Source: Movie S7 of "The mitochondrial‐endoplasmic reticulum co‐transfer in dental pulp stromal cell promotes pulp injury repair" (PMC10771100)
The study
The authors use primary dental pulp stromal cells (DPSCs), with LPS as the injury stimulus, to ask whether healthy cells pass mitochondria to injured ones and whether contacts between mitochondria and the endoplasmic reticulum matter for this.

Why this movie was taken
It belongs to a set of live-cell movies of mitochondrial motility in DPSCs under different conditions. The caption names a mitochondrial transfer donor DPSC, 5 μg/mL LPS. It is unclear whether the LPS was given to the donor itself or to the recipient cells co-cultured with it. Red is presumably mito-mRFP, the label used for donor mitochondria; no other channel is visible. Single panel, with no printed labels, clock or scale bar. The methods give a 15 s observation interval for live imaging; total duration and scale are not stated. Human and rat DPSCs were both used; the species here is not stated. The movie was matched by its listed caption; the neighbouring motility movies could look similar.

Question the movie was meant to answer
How do the mitochondria of a donor DPSC move and distribute in this condition?

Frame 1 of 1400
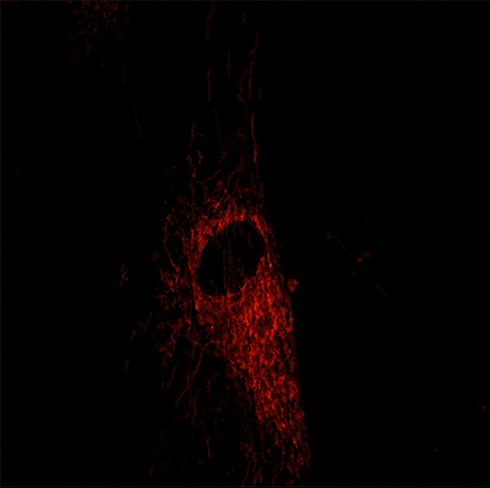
This is a dental pulp stromal cell, a spread, elongated mesenchymal cell whose mitochondria are presumably labelled with mito-mRFP; the nucleus, ER and plasma membrane are unlabelled. In cells of this kind, kinesin and dynein carry mitochondria along microtubules through Miro–TRAK adaptors, while fusion and Drp1-driven fission reshape them, often at ER contacts. The experiment asks how these mitochondria move and distribute in a donor cell under the LPS condition, since transfer would require some of them to reach the periphery. Whether LPS acted on this cell directly is unclear.

At the start, the cell keeps most of its mitochondria close to the nucleus. They enclose the dark nuclear space and crowd into a dense, interwoven mass on one side that extends into a broad process, perhaps following microtubules from a nearby centrosome. Sparse, thread-like mitochondria run lengthwise into the thinner cytoplasm at both ends, as expected for organelles aligned on microtubule tracks. Shorter pieces and small rings lie on the less crowded flank, so the network is mixed rather than wholly fragmented. A ring-shaped body at the margin and faint pieces beyond it could lie in thin processes, in neighbouring cells or outside cells; one frame shows neither movement nor transfer.

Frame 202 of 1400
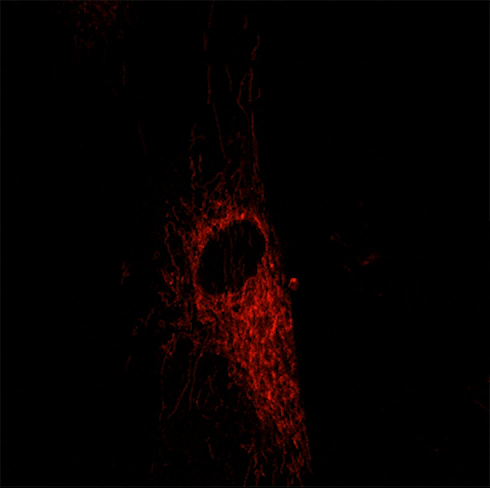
The cell keeps its mitochondria near the nucleus while rearranging them locally, and it begins to draw those in the upper process inward. The threads there shift together toward the nucleus by about a twentieth of the nuclear length, while the nucleus and dense mass hardly move. Such a shared shift would fit dynein-driven transport, or the cytoskeleton of the process carrying its organelles along; the movie cannot separate them. The movie holds each image for about 100 frames, so only two new images fall in this interval and fast runs would be missed.

The perinuclear mass stays put, but its mesh is rewoven: a small gap within it fills, and neighbouring strands change course, probably through short opposing movements, fusion, fission and bending. A mitochondrion beside the nucleus now curves over at its tip, and slender threads appear longer or more continuous toward both ends of the cell, by extension or by coming into focus. Thin threads also persist across the nuclear area, so some mitochondria probably lie just above or below the nucleus.

The ring-shaped body at the margin stays in place but becomes more compact and brighter on one side, suggesting a swollen or curled mitochondrion that is folding or tilting. The faint pieces beyond shift slightly, with no visible handover.

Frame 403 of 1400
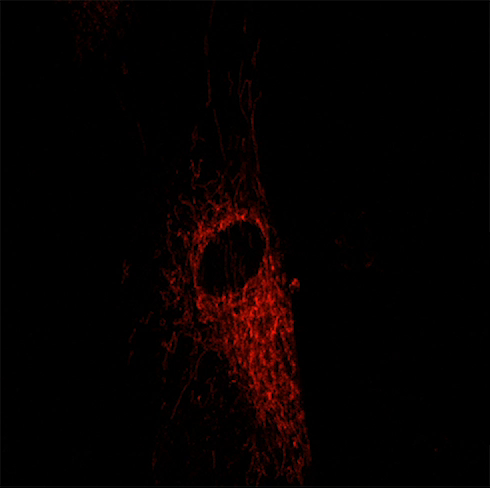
The cell is remodelling its mitochondria mainly in the sparse cytoplasm, while the perinuclear reserve stays beside a nearly still nucleus. Below the nucleus, two neighbouring lengthwise threads almost touch midway. The upper part of one then lines up with the lower part of the other as one long, smoothly arched mitochondrion, while the remaining ends break up or dim. Contact followed by fission and fusion could exchange their halves in this way, although overlapping threads could look the same. On the flank, the hooked mitochondrion loses its bent arm but keeps its main shaft, so it unhooks rather than breaking down.

In the upper process, one limb of a looped mitochondrion sends a thin tubule outward, by about a fifth of the nuclear length in the last image. It does so while its neighbours keep shifting slowly toward the nucleus. Kinesin probably pulls it along a microtubule; in other cells KIF5B draws out such tubules, mostly at ER contacts (PMC7478960). Outward runs and inward drift thus coexist in one process. Within the dense mass, small gaps open just below the nucleus, probably as crowded strands slide past one another.

The marginal body becomes lobed and notched but stays where it was, which fits a curling or folding mitochondrion, although a vesicle remains possible. The faint pieces beyond the margin dim and scatter, perhaps by leaving the focal plane. None is seen leaving the donor cell.

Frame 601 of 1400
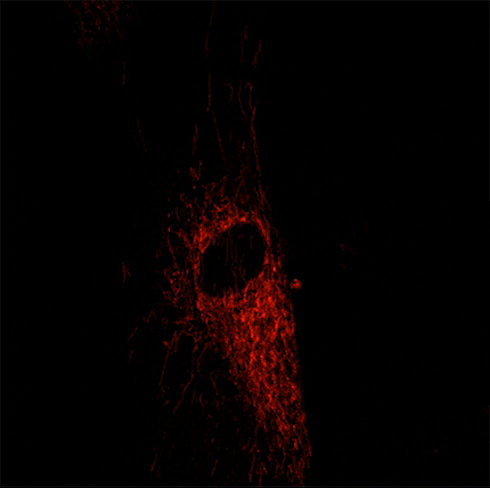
The cell pulls a thin mitochondrial tubule outward through its upper process and then probably breaks it, the clearest directed run so far. The tubule's tip keeps advancing by about a fifth of the nuclear length per image. By the end a separate piece lies ahead of a gap, its front at the same pace, while the rest of the limb stays behind. Kinesin-driven pulling followed by fission would do this; in other cells a thin mitochondrial tail under tension can detach in this way, with Drp1 and ER wrapping (PMC10998583). A dim, out-of-focus middle remains possible. The neighbouring threads still shift toward the nucleus and end in hooks, so this run goes against the local trend.

On the flank below the nucleus, a short stub lengthens steadily over both images into a straighter mitochondrion pointing away from the nucleus, as expected for extension along a microtubule, with fusion perhaps adding length. The lower part of the arched mitochondrion beside it persists, but its link to the root it had just joined weakens and it kinks toward its earlier root. A short curved thread lies nearby. At the upper nuclear pole, longer branches give way to a shorter mesh with no clear gain in mitochondria.

The gaps beneath the nucleus close while the mesh further down the mass looks more open. The marginal body stays lobed and in place, and no mitochondrion visibly leaves the cell.

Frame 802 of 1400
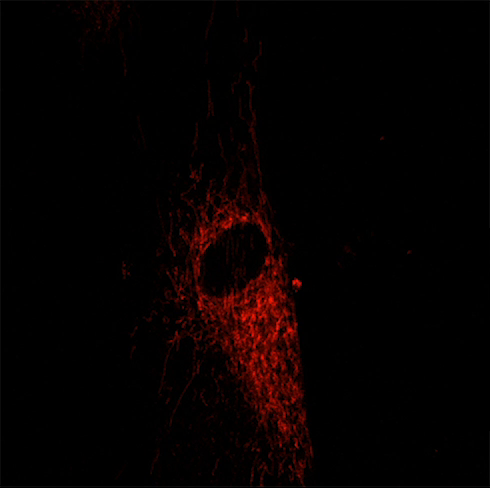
The cell continues to move mitochondria both ways in its upper process. A short piece now sits farther out, at the edge of the view, where the detached tubule would be expected; it is probably the same mitochondrion, and it then stays still. The other threads keep shifting toward the nucleus, and the long thread joining the process to the upper cap shortens from its outer end. The cap itself shows a somewhat more open, branched lattice, a small change that focus could also produce.

Below the nucleus, the kinked mitochondrion reconnects with its earlier root as a smooth, continuous thread instead of dividing at its thin part. The straight thread on the flank lengthens a little further. The short curved thread nearby gives way to scattered pieces, and the branches where the long threads begin become more looped. The cell thus keeps extended and short mitochondria side by side, with no general fragmentation.

The perinuclear reserve keeps its place while its inner mesh is rewoven. The marginal body is compact and bright again without travelling. A few faint specks appear well beyond the cell but none is traceable to it, so export remains unshown. The straight lines over the nucleus follow the cell's long axis and shift with the nucleus, so they are more likely mitochondria above or below it than a reconstruction pattern.

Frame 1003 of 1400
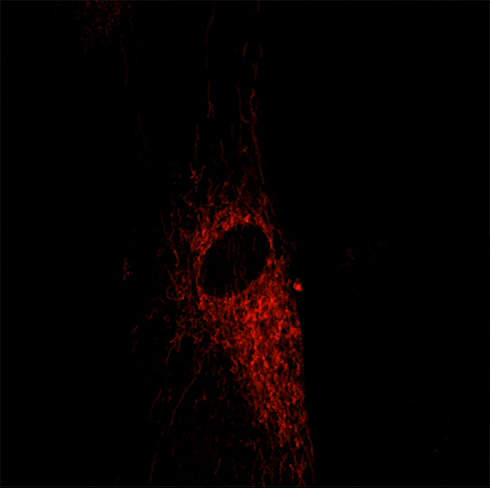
The cell probably divides one of its long peripheral mitochondria here. The straight thread on the flank below the nucleus is still continuous, and slightly longer, in the one image between. It then gives way to a short stub near the network and a separate piece farther out, reaching beyond where the thread had ended. Fission, probably by Drp1, followed by outward transport of the distal piece would fit, although a thinned or out-of-focus middle could look the same. The smooth thread beside it stays intact but is again aligned with its other root, as if this mitochondrion can switch partners at the same junction.

In the upper process, a small hooked piece comes into line with the limb that had lost its tubule. Together they look like one straightened thread that meets its neighbour at the base, suggesting end-to-end fusion or close alignment. The process's threads continue to move slowly toward the nucleus, and the piece at the edge of the view is gone. The cap at the upper nuclear pole looks slightly thicker and shorter-stranded. Small loops form on the nuclear flank.

The perinuclear reserve stays in place. The marginal body becomes more compact, and the distant specks mostly vanish without contacting the cell, so transfer remains unshown.

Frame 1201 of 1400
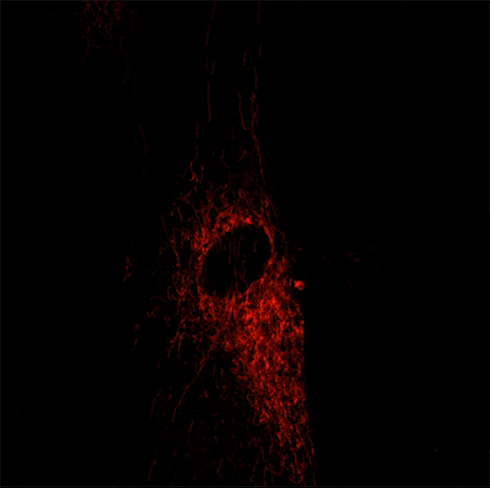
The cell lengthens and aligns mitochondria in its sparse flank, so the probable fission seen earlier does not start a general breakdown. Beside the nucleus, two strands that met in a fork become one nearly continuous thread. End-to-end fusion by mitofusins and OPA1 could do this, though sliding together on one microtubule or a slight focus change could also complete it. Below, the stub left by the break gains a longer partner strand rooted in the network, while the distal piece stays put and does not visibly rejoin. The smooth thread next to it becomes slightly kinked but remains intact and connected to the mass.

The upper process keeps drawing its threads toward the nucleus. The cap continues to rearrange its branches, but no more mitochondria lie beyond it than before, so this is not outward spread. The dense mass is rewoven without moving away from the nucleus.

The marginal body regains a hollow centre, so it has not collapsed for good; a curled mitochondrion or a vesicle both remain possible. One faint streak leaves the distant pieces and steps across the gap toward the donor's margin, then stops short of it. It may lie in a neighbour's thin process; the direction is toward the donor and no mitochondrion is seen leaving it.

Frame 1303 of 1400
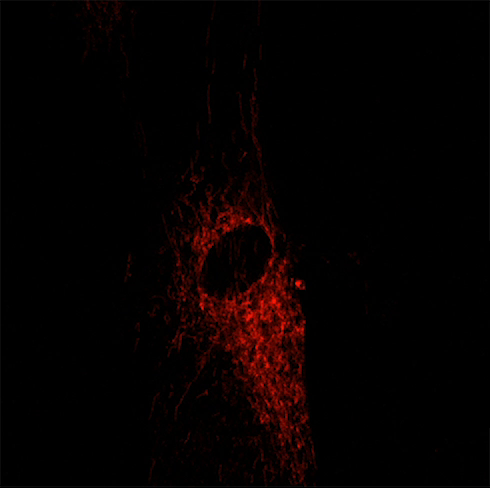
The cell keeps its mitochondria gathered around the nucleus, with small local changes and no outward wave. Several long, nearly parallel threads lie on the outer side of the upper cap, but the threads in the process beyond still shift slightly toward the nucleus, and no more mitochondria fill the neck of the process than before. They are probably aligned on shared microtubules rather than being sent outward.

Beside the nucleus, the thread that had become continuous remains so and looks thicker near its inner end, which favours a lasting join or stable alignment over renewed fission. Loops and short pieces persist around it. The smooth thread below broadens into a looped root and looks paler partway along, so it may be remodelling there; focus could contribute. A short, bent mitochondrion beside it becomes longer and more distinct. The separate distal piece on the flank stays where it was.

The perinuclear reserve stays anchored and the marginal body becomes notched. The faint streak in the gap beyond the margin has not advanced further, and no mitochondrion visibly leaves the cell.

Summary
The dental pulp stromal cell keeps most of its mito-mRFP-labelled mitochondria around and to one side of the nucleus, and a smaller set in the sparse flank and processes. In such cells, microtubule motors move these organelles while fusion and fission reshape them; neither is labelled here.

The dense reserve is rewoven throughout but never disperses. The upper process behaves differently: from frame 1 to 1303 its threads shift together toward the nucleus by about a quarter of the nuclear length, and isolated pieces on the lower flank also move inward, by about a sixth. Against this trend, one tubule runs outward between 403 and 601 and probably detaches; a piece still farther out at 802 is probably the same one. On the flank, one thread lengthens (403 to 901) and probably divides by 1003, and strands beside the nucleus merge by 1201 and remain joined at 1303.

The movie contains only 14 images, each held for about 100 frames. If they are 15 s apart, as the methods state, it covers a little over three minutes.

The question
The movie answers this partly. Distribution is clear: a persistent perinuclear reserve, with sparse, lengthwise mitochondria in the flank and processes. Movement is mostly local bending and rewiring, plus a slow net inward shift in the sparse periphery and rare outward runs. The tubule's front advances about a fifth of the nuclear length per image, roughly ten times faster than the inward shift around it.

Absolute speeds need a scale, and fission or fusion can be mimicked by focus. The companion movie of DPSCs without a named LPS condition shows no comparable inward sweep, but each condition is one field, so no LPS effect can be assigned. In the companion transfer movie, a file of donor mitochondria advances along a process to a labelled recipient; nothing like that appears here. Another faintly labelled cell lies beyond the upper process, but no mitochondrion is seen crossing to it.

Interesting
The shared inward shift keeps the threads' spacing, which suggests flow or shortening of the process's cytoskeleton more than separate runs; dynein-driven transport, which in fibroblasts uses TRAK2 and Miro1 (PMC5793800), is the alternative. The neighbouring cell does not share this lengthwise shift, so it is not stage drift. I am confident of the shift, not of its cause. Imaging tubulin, actin and the membrane together would test it.

The outward tubule resembles kinesin-pulled tubulation, which in other cells occurs mostly at ER contacts (PMC7478960), followed by detachment under tension (PMC10998583). This would link the ER contacts studied here to export toward the periphery. I am fairly sure of the extension and less sure of the break. Faster imaging with an ER label would test it.

The lower part of the smooth flank thread is recognisable from frame 1 to 1303 while it aligns in turn with two different roots. It may exchange partners by fusion and fission at one junction, or simply overlap them. Photoactivating one segment would tell.

The marginal body changes from a ring (1) to lobed (403), compact (802, 1003) and notched (1303), keeping its place at the margin. It could be a curled mitochondrion, or one held in a bleb or vesicle; membrane and lysosome labels would test this. Small ring-shaped mitochondria on the flank persist throughout. Such rings are a stress marker in other cells (PMC12377718), but here they are few and have no control.

The nucleus shifts sideways mostly with the neighbouring cell, so much of that is probably stage drift. Its size stays the same, and it turns by only a few degrees.

